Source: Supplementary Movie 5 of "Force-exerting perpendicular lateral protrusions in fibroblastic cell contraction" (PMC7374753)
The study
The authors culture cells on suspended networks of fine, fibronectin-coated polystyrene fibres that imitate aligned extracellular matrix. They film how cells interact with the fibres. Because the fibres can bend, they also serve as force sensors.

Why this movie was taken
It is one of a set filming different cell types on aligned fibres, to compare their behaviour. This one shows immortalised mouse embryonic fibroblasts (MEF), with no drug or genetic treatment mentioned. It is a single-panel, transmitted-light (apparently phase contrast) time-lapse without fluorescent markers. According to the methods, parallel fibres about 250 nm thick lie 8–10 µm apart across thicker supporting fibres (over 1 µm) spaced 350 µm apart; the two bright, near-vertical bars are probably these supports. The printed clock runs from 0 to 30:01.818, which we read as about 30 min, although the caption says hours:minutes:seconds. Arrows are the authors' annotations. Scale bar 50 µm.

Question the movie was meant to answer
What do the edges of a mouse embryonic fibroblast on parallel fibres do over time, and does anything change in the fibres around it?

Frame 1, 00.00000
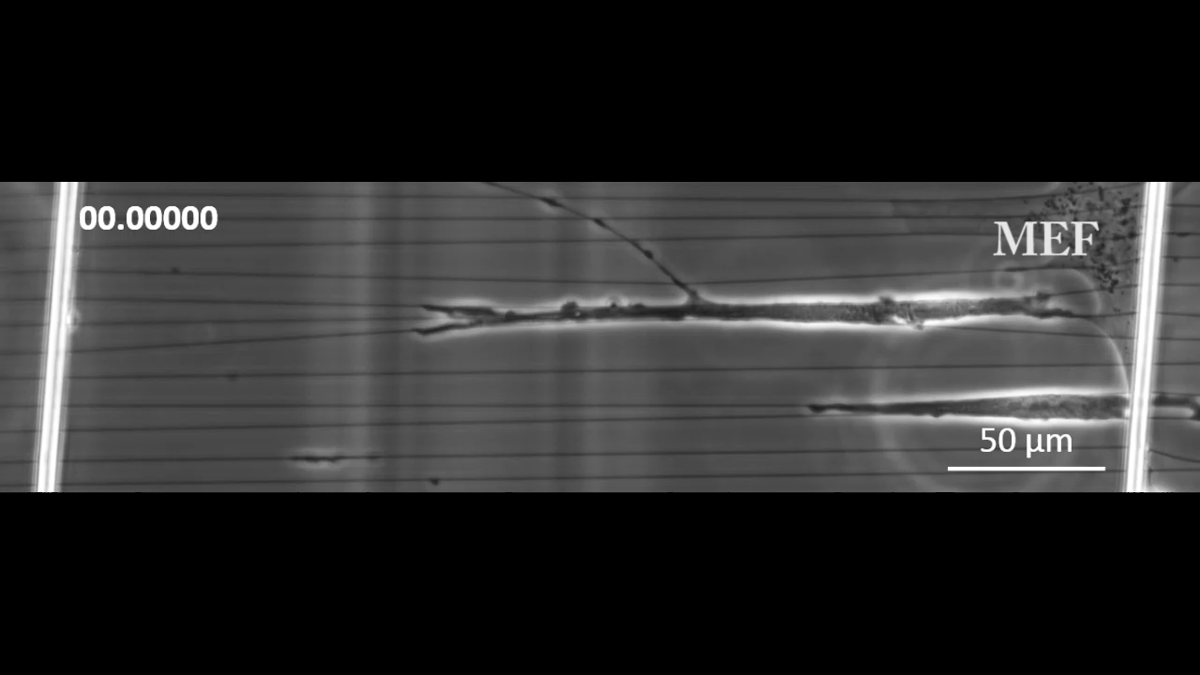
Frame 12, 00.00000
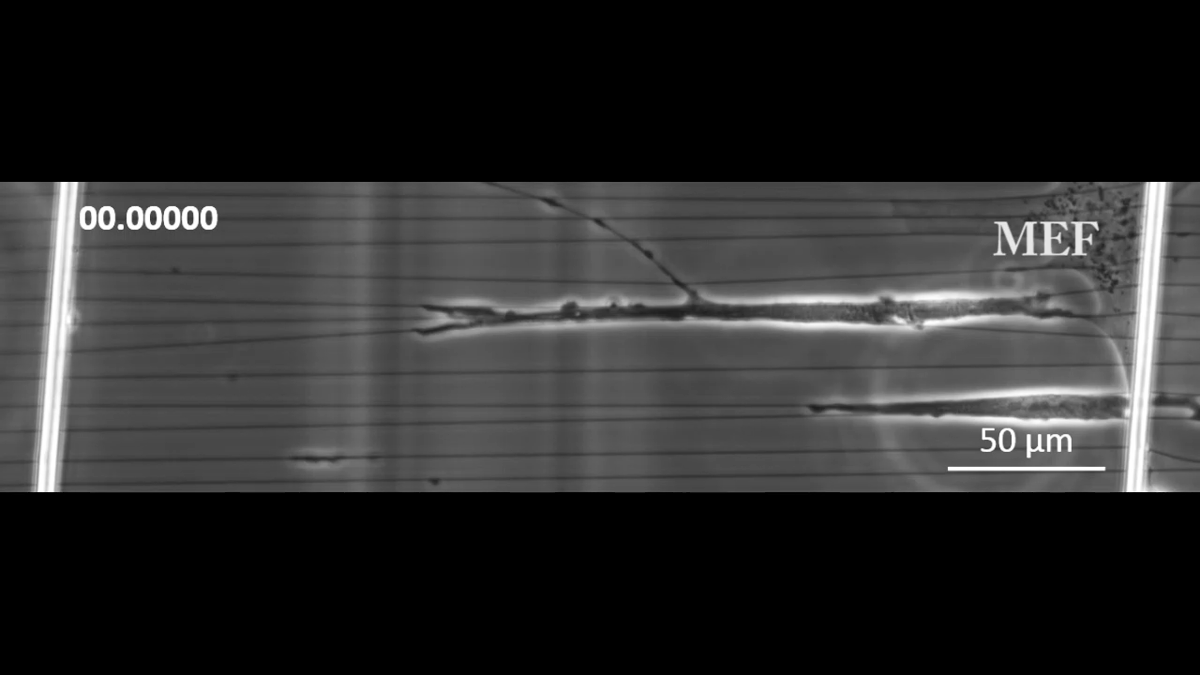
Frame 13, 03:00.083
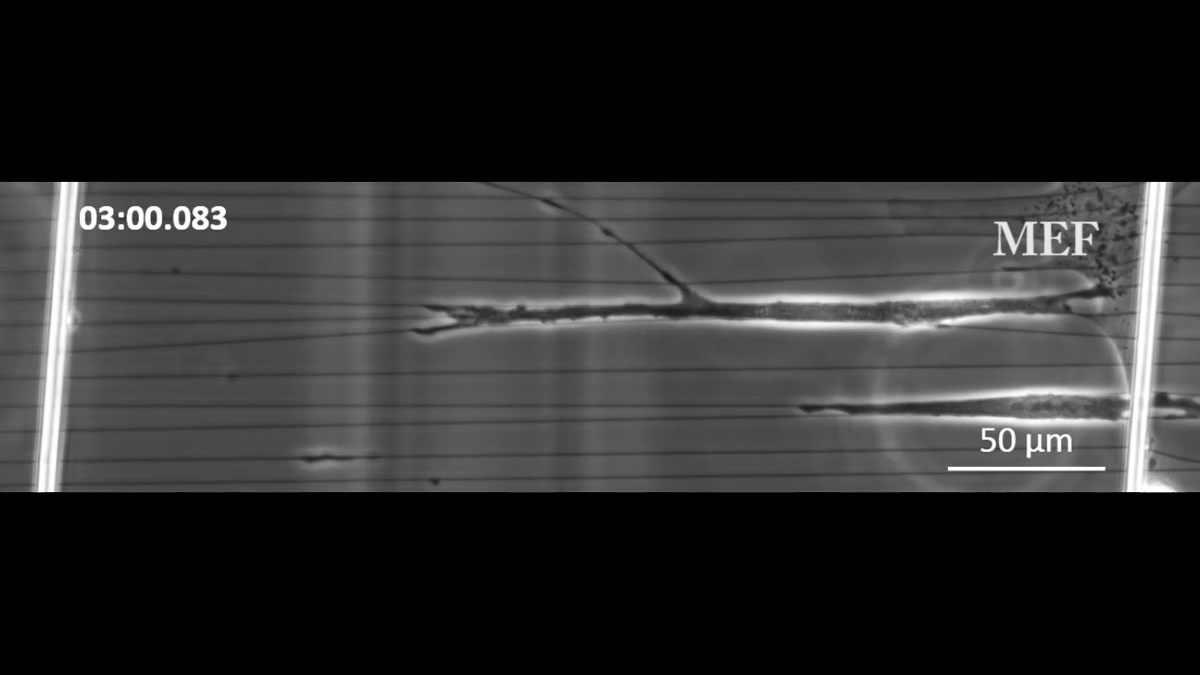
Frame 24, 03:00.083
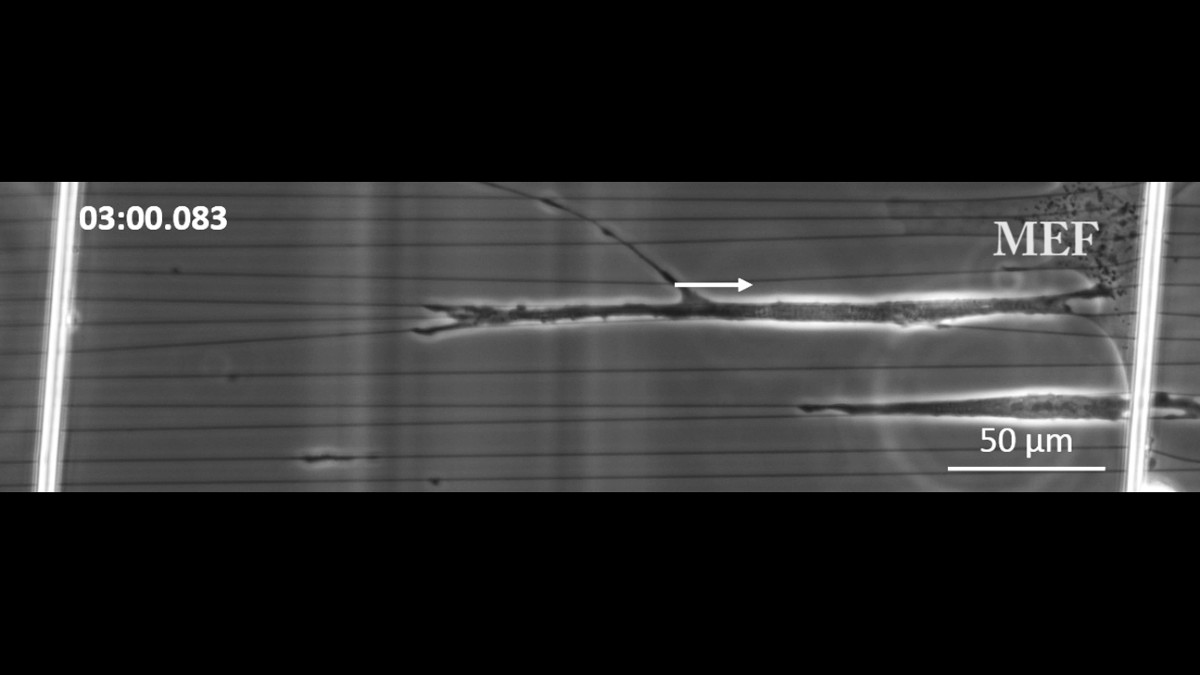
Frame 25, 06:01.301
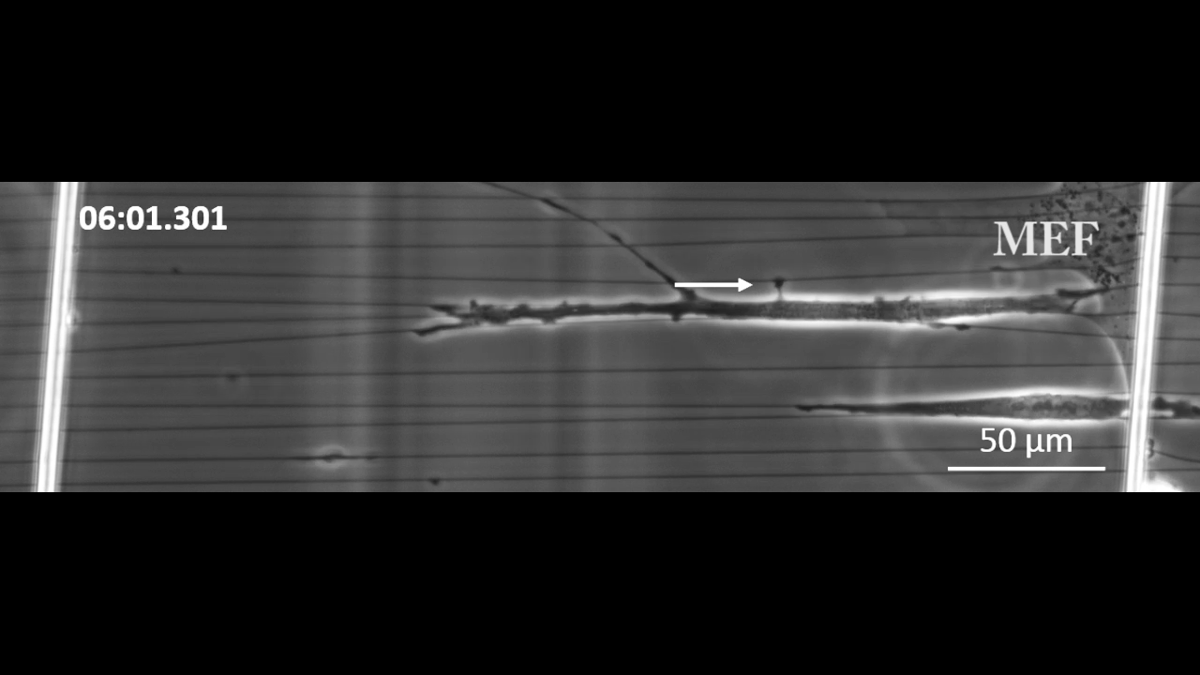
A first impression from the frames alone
The strand's outer part drifts more than its base, so something outside the field may be pulling or carrying it. The strand merges with the cell through a web, yet by 30 min its outermost visible part has shifted roughly 10-14 µm toward the far end, while its base has moved less. Its beads shift and it becomes kinked where it crosses fibres, so it seems to slide over some fibres and catch on others. A protrusion driven only from this cell should not obviously move most at its distant part. It may be a tether to another cell, a post-division or long intercellular bridge, or a loose fibre coated with membrane. If it joins two cells, part of the fibre bending credited to this cell could come from an unseen partner.

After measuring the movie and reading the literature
A slanted cell strand swings, snags, bends fibre
A long beaded strand leaving one fibroblast's side seems to drift twice as far at its outer end, but much of that is because the outer part lies at a shallower angle; it catches on fibres and one crossed fibre bends towards the visible cell, and what holds its far end is out of view.

What could not be tested comes first: the movie has no wide field, no label and no cut, so the strand's far end, its tension and its composition are unknown. Everything below concerns one strand on one MEF, in 11 images.

The strand is continuous with the cell through a web and already at least 72 um long in the first image, about twice the longest twine the source paper reports. It is more likely a pre-existing tether or retraction fibre than a new protrusion. The paper shows it, unmarked, in Supplementary Fig. 1.

The first reader is right that it moves and kinks, and that its edge shifts about 13 um horizontally against 6.6 um near the base. The stage is steady. But the strand lies at about 18 degrees at the edge and 41 at the base, and a sideways shift of a shallow line looks large along the horizontal. At right angles to the starting direction the shift is 4.2 um at the edge, 2.9-4.9 um between, and 4.4 um at the base. Much of the contrast is therefore geometry. Not all of it need be: the edge steepens to about 31 degrees, which would raise its share, and from 21 to 30 minutes the edge moved 2.6 um against 1.4 um at the base.

Two tests bear on an outside pull. The inner half moves first and the outer part lags until late. The piece beyond the outermost fibre steepens from 17 to 31 degrees and is roughly consistent with swinging about a point 5 um above the crop. That fit is loose, with residuals up to 6.5 px, no steepening in the first four images, and no formal test against a moving end. Contact with the outermost fibre grows from 8 to 17 um, mostly late; zipping or membrane growth along it would look alike.

At one of three tracked crossings, the fibre, straight at first, becomes a cusp at the strand, moved 2.2-2.4 um toward the visible cell; the other two scarcely move there. That passes the paper's 2 um threshold, and its direction is toward the seen cell. The cause is inferred.

A comparable thin tether is left between two separating cells in 1 of 5 other movies opened; its drift was not measured. The same laboratory later described nanotubes on such fibres that form as cells part, bend at fibres and carry beads. This strand is best filed with that kind, or with retraction fibres. Distal pulling is not supported, and not excluded.

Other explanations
For the cause of motion: (1) Unseen partner actively pulling or carrying the outer end: about 20%. For: beads, length, late outer movement (21-30 min). Against: outer part lags early, steepens rather than staying parallel, 0 of 3 fibres dragged outward clearly. Not excluded; a static partner fits too. (2) Growth of membrane along F1 and F3: about 15%. For: webs at crossings, Fig. 4a shows growth along a fibre after engagement. Against: does not by itself explain the base shift. (3) Anything else: about 5%. Stage drift or frame artefact below 1%. For identity: new twine unlikely, since at least 72 um and present in frame 1 against the paper's 5-35 um; loose coated fibre about 5%, against it kinks within minutes, changing visible length, beads moving both ways.

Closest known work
PMC9030013 (opened in part; same laboratory and fibre system, mesothelioma cells): tunnelling nanotubes form as cells move apart, are longest on aligned fibres, bend where anchored to fibres, and carry 'gondolas' that stall at junctions. Same: long beaded strand, bends at fibres, bead movement. Left as new: only one MEF example in which kinks form during the film and one crossed fibre is deflected; the passages I read do not report deflection, and I did not read the whole paper. PMC7374753 (opened): twines and PLPs deflect neighbouring fibres, but are 5-35 um and from one cell. PMC5478281 (not opened): tension-controlled axon zippering. PMC9551289 (not opened): nanotube mechanics.

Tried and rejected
First minimum-cost trace ran into the black border; discarded and replaced by a direction-constrained trace checked by overlay. Row-minimum points at y=230 in a check jumped off the strand in some images and were not used. F4 tracking beyond x about 690 jumps onto the cell; isolated spikes in F2/F3 are the strand, so F3 is quoted beside its crossing. Stage drift rejected. Outer pulling as the needed cause was not supported, but is not excluded.

